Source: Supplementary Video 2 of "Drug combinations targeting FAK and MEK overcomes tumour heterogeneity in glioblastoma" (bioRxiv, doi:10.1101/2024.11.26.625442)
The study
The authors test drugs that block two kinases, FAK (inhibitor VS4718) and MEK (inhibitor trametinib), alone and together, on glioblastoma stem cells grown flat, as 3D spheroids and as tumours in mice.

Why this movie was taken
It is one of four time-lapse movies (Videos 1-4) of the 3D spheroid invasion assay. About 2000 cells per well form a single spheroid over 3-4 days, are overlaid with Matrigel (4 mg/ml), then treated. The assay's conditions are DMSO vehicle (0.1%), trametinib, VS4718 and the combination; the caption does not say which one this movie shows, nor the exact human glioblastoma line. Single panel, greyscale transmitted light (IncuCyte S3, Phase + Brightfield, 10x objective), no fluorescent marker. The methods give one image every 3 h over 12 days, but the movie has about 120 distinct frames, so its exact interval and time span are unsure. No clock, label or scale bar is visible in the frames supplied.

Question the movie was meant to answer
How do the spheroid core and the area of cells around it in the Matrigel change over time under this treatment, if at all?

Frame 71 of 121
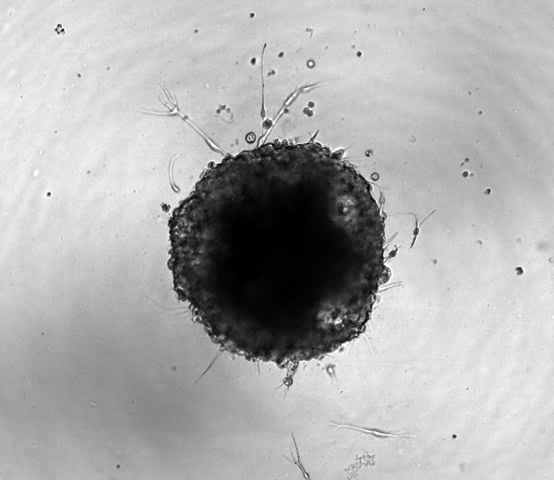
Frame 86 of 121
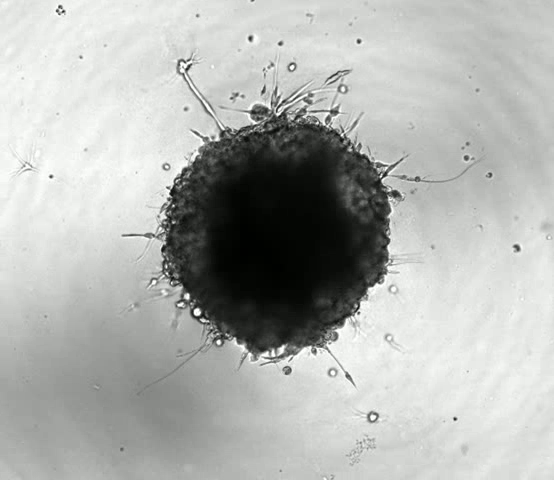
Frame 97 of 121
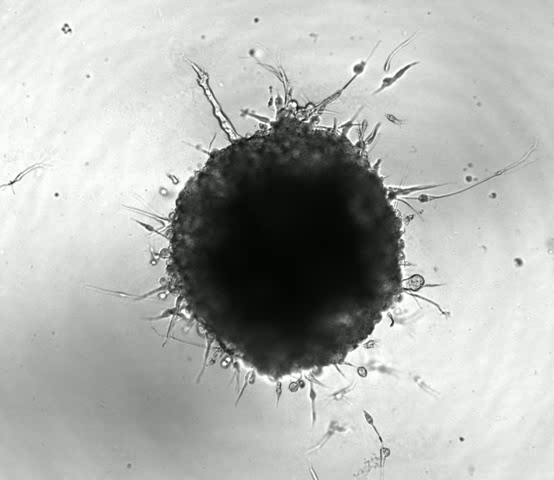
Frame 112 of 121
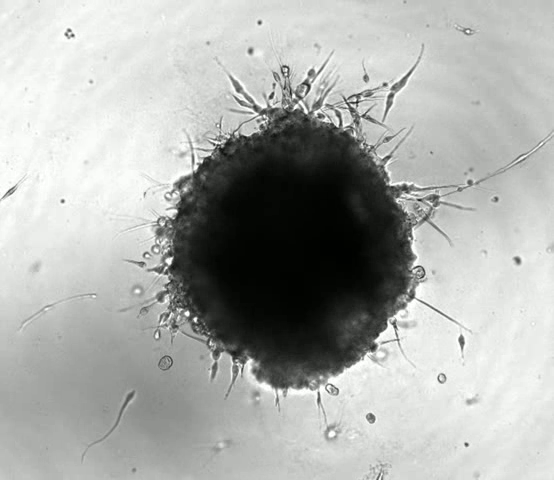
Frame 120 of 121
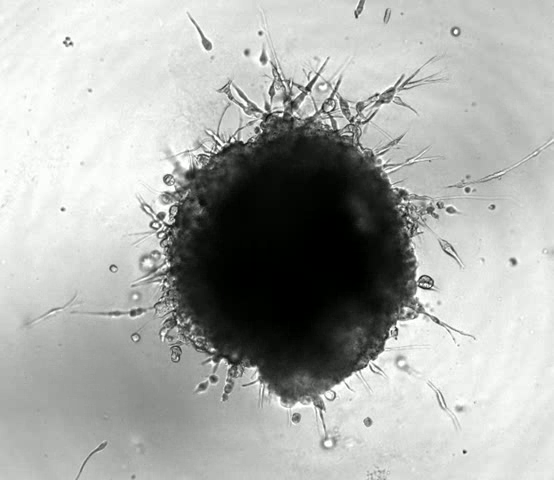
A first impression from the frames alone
A rim cell keeps a very long curved process for many frames before its body travels along it. Seen: a thin process longer than half the core width is present by frames 86-97 while its base stays at the rim. By frames 109-113 a swelling lies far out along the same curve, and at frame 120 the tail is clear of the rim. Known: glioma cells can migrate by leading-process extension then saltatory body movement, and can form long membrane tubes called tumour microtubes. Inference: the delay suggests protrusion and body/nuclear translocation are separately controlled, and the second step may be the one that is slowed here. The process may alternatively be a track used by a second cell.

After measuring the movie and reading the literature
Cell body follows long process after a delay
In a glioblastoma spheroid treated with a FAK inhibitor, one process grew to about 0.5 mm and a body-like swelling left the spheroid's edge and travelled out along it about ten frames later, but whether that swelling belongs to the same cell, and whether the drug matters, cannot be told from unlabelled images.

What cannot be said comes first. No label identifies cells here, and no lag was measured in the control movies, so neither single-cell ownership nor a drug effect was tested. Everything below is one process in one spheroid. The published paper names the movie as FAK inhibitor VS4718 at 750 nM.

The upper right flank of the spheroid puts out a forked process by frames 77-79. One branch fades and the other grows, curving, to 88 px at frame 85 and 157 px at frame 99, two thirds of the core's diameter and about 0.5 mm by the figure's scale bar. Meanwhile a spindle sits near the rim from frame 87 to 96. It is gone at frame 97, and a swelling appears further out at frame 98, reaching x 544 by frame 111. The stalk breaks at frames 113-114. So the first reader's outline holds, with the travel starting about ten frames earlier than stated and the tail coming free earlier too.

I first read the kymograph as three swellings travelling in turn, hence several cells on a shared track. A stricter search with frame-shuffled controls supported only one of three. The swelling that leaves as the spindle disappears passed: 6 px per frame outward, 0 of 100 shuffles as high, and low scores off the path. The other two failed (18 and 29 of 100 shuffles as high, with near-still lines scoring better). They remain visual impressions. I therefore now favour one cell, extension then delayed body movement (about 50%), over a shared track (about 35%). Against my reading, the outer part shows two filaments at frames 93-101, another rim process joins the path from frame 102, and a docked round cell hides the moment when the spindle would become the swelling. Elsewhere in this movie a tube carries swellings for tens of frames and then collapses, so a swelling need not be a cell body.

Whether the body step is slowed by the drug is open. Long processes with bodies along them are visible in all three other movies, DMSO, trametinib and combination, though they were not counted.

The source paper plots invasive area (Fig 6) and caspase-3 (Supplementary Figure 6), not this. The biology is known: ROCK inhibition separates microtube growth from body movement in GBM spheroids in Matrigel (PMC9103681), and GBM cells have been filmed moving along microtubes (PMC12916726). What is left is one uncontrolled example. Sparse nuclear and membrane labels at 10-20 min intervals would decide it.

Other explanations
1. A shared track used by two or more cells (about 35%). For: side-by-side filaments, a converging rim process, and S1 and S3 by eye. Against: S1 and S3 failed the motion test (18/100 and 29/100 shuffles as high), so successive travel by several bodies is not established.
2. Swellings are cytoplasm or contraction bulges, not bodies (about 10%). For: another tube in this movie (upper left, f74-106) carries swellings at varying positions for tens of frames and then collapses to the core. Against: S2 becomes a spindle like the free cells.
3. Body movement specifically slowed by FAK inhibition (about 5%; would be an addition to the first reading). For: this is the VS4718 movie. Against: similar processes in 3 of 3 other conditions; no lag compared.
4. Drift, focus or splice artefact (under 1%): registration on a fixed particle and frame differences argue against it.

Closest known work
Nearest: PMC9103681 (opened): patient-derived GBM spheroids in Matrigel, where ROCK inhibition lengthens tumour microtubes while cell bodies stay near the core. SAME: protrusion and body movement can be separated in nearly the same assay. DIFFERS: ROCK rather than FAK, measured groups. What is left as new here: one unlabelled example under a FAK inhibitor, with no comparison.
PMC12916726 (opened): bright-field movies of GBM cells moving along tumour microtubes (6.5 um/h on, 1.8 um/h off), sometimes reversing. SAME: bodies travelling along long processes. DIFFERS: microtubes link neurospheres, no FAK drug. S2 here, at 6 px/frame, is about 19 um/frame, or 6-12 um/h depending on frame interval.
PMC10684558 (opened): model citing Osswald 2015, nuclei travelling along microtubes up to 500 um long. In vivo basis, not a drug test.
PMC7490296, PMC11790904 (not opened, abstracts): two-step saltatory migration of neurons.
PMC12114623 (opened): published source; not reported in the passages read. PMC6503361 (opened): no match for search words.

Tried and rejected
My first reading, three successive travelling swellings on a shared track (60%), was withdrawn as the lead: in a check only 1 of 3 passed. A check has limits: one constant velocity per segment, a wide band that dilutes thin swellings, debris at x 462-484 masked (S1 and S3 cross it) and nearby rim material raising the near-still scores; it did find S2, so failure for S1 and S3 means not shown, not shown absent. Whole-field phase correlation on the upper-left corner was noisy and was replaced by particle tracking. The tip detector fails before f85 because of debris and the field edge. The hand-picked S1-S3 fits measure smoothness only. No lag comparison between drugs was attempted, because processes and bodies could not be paired.

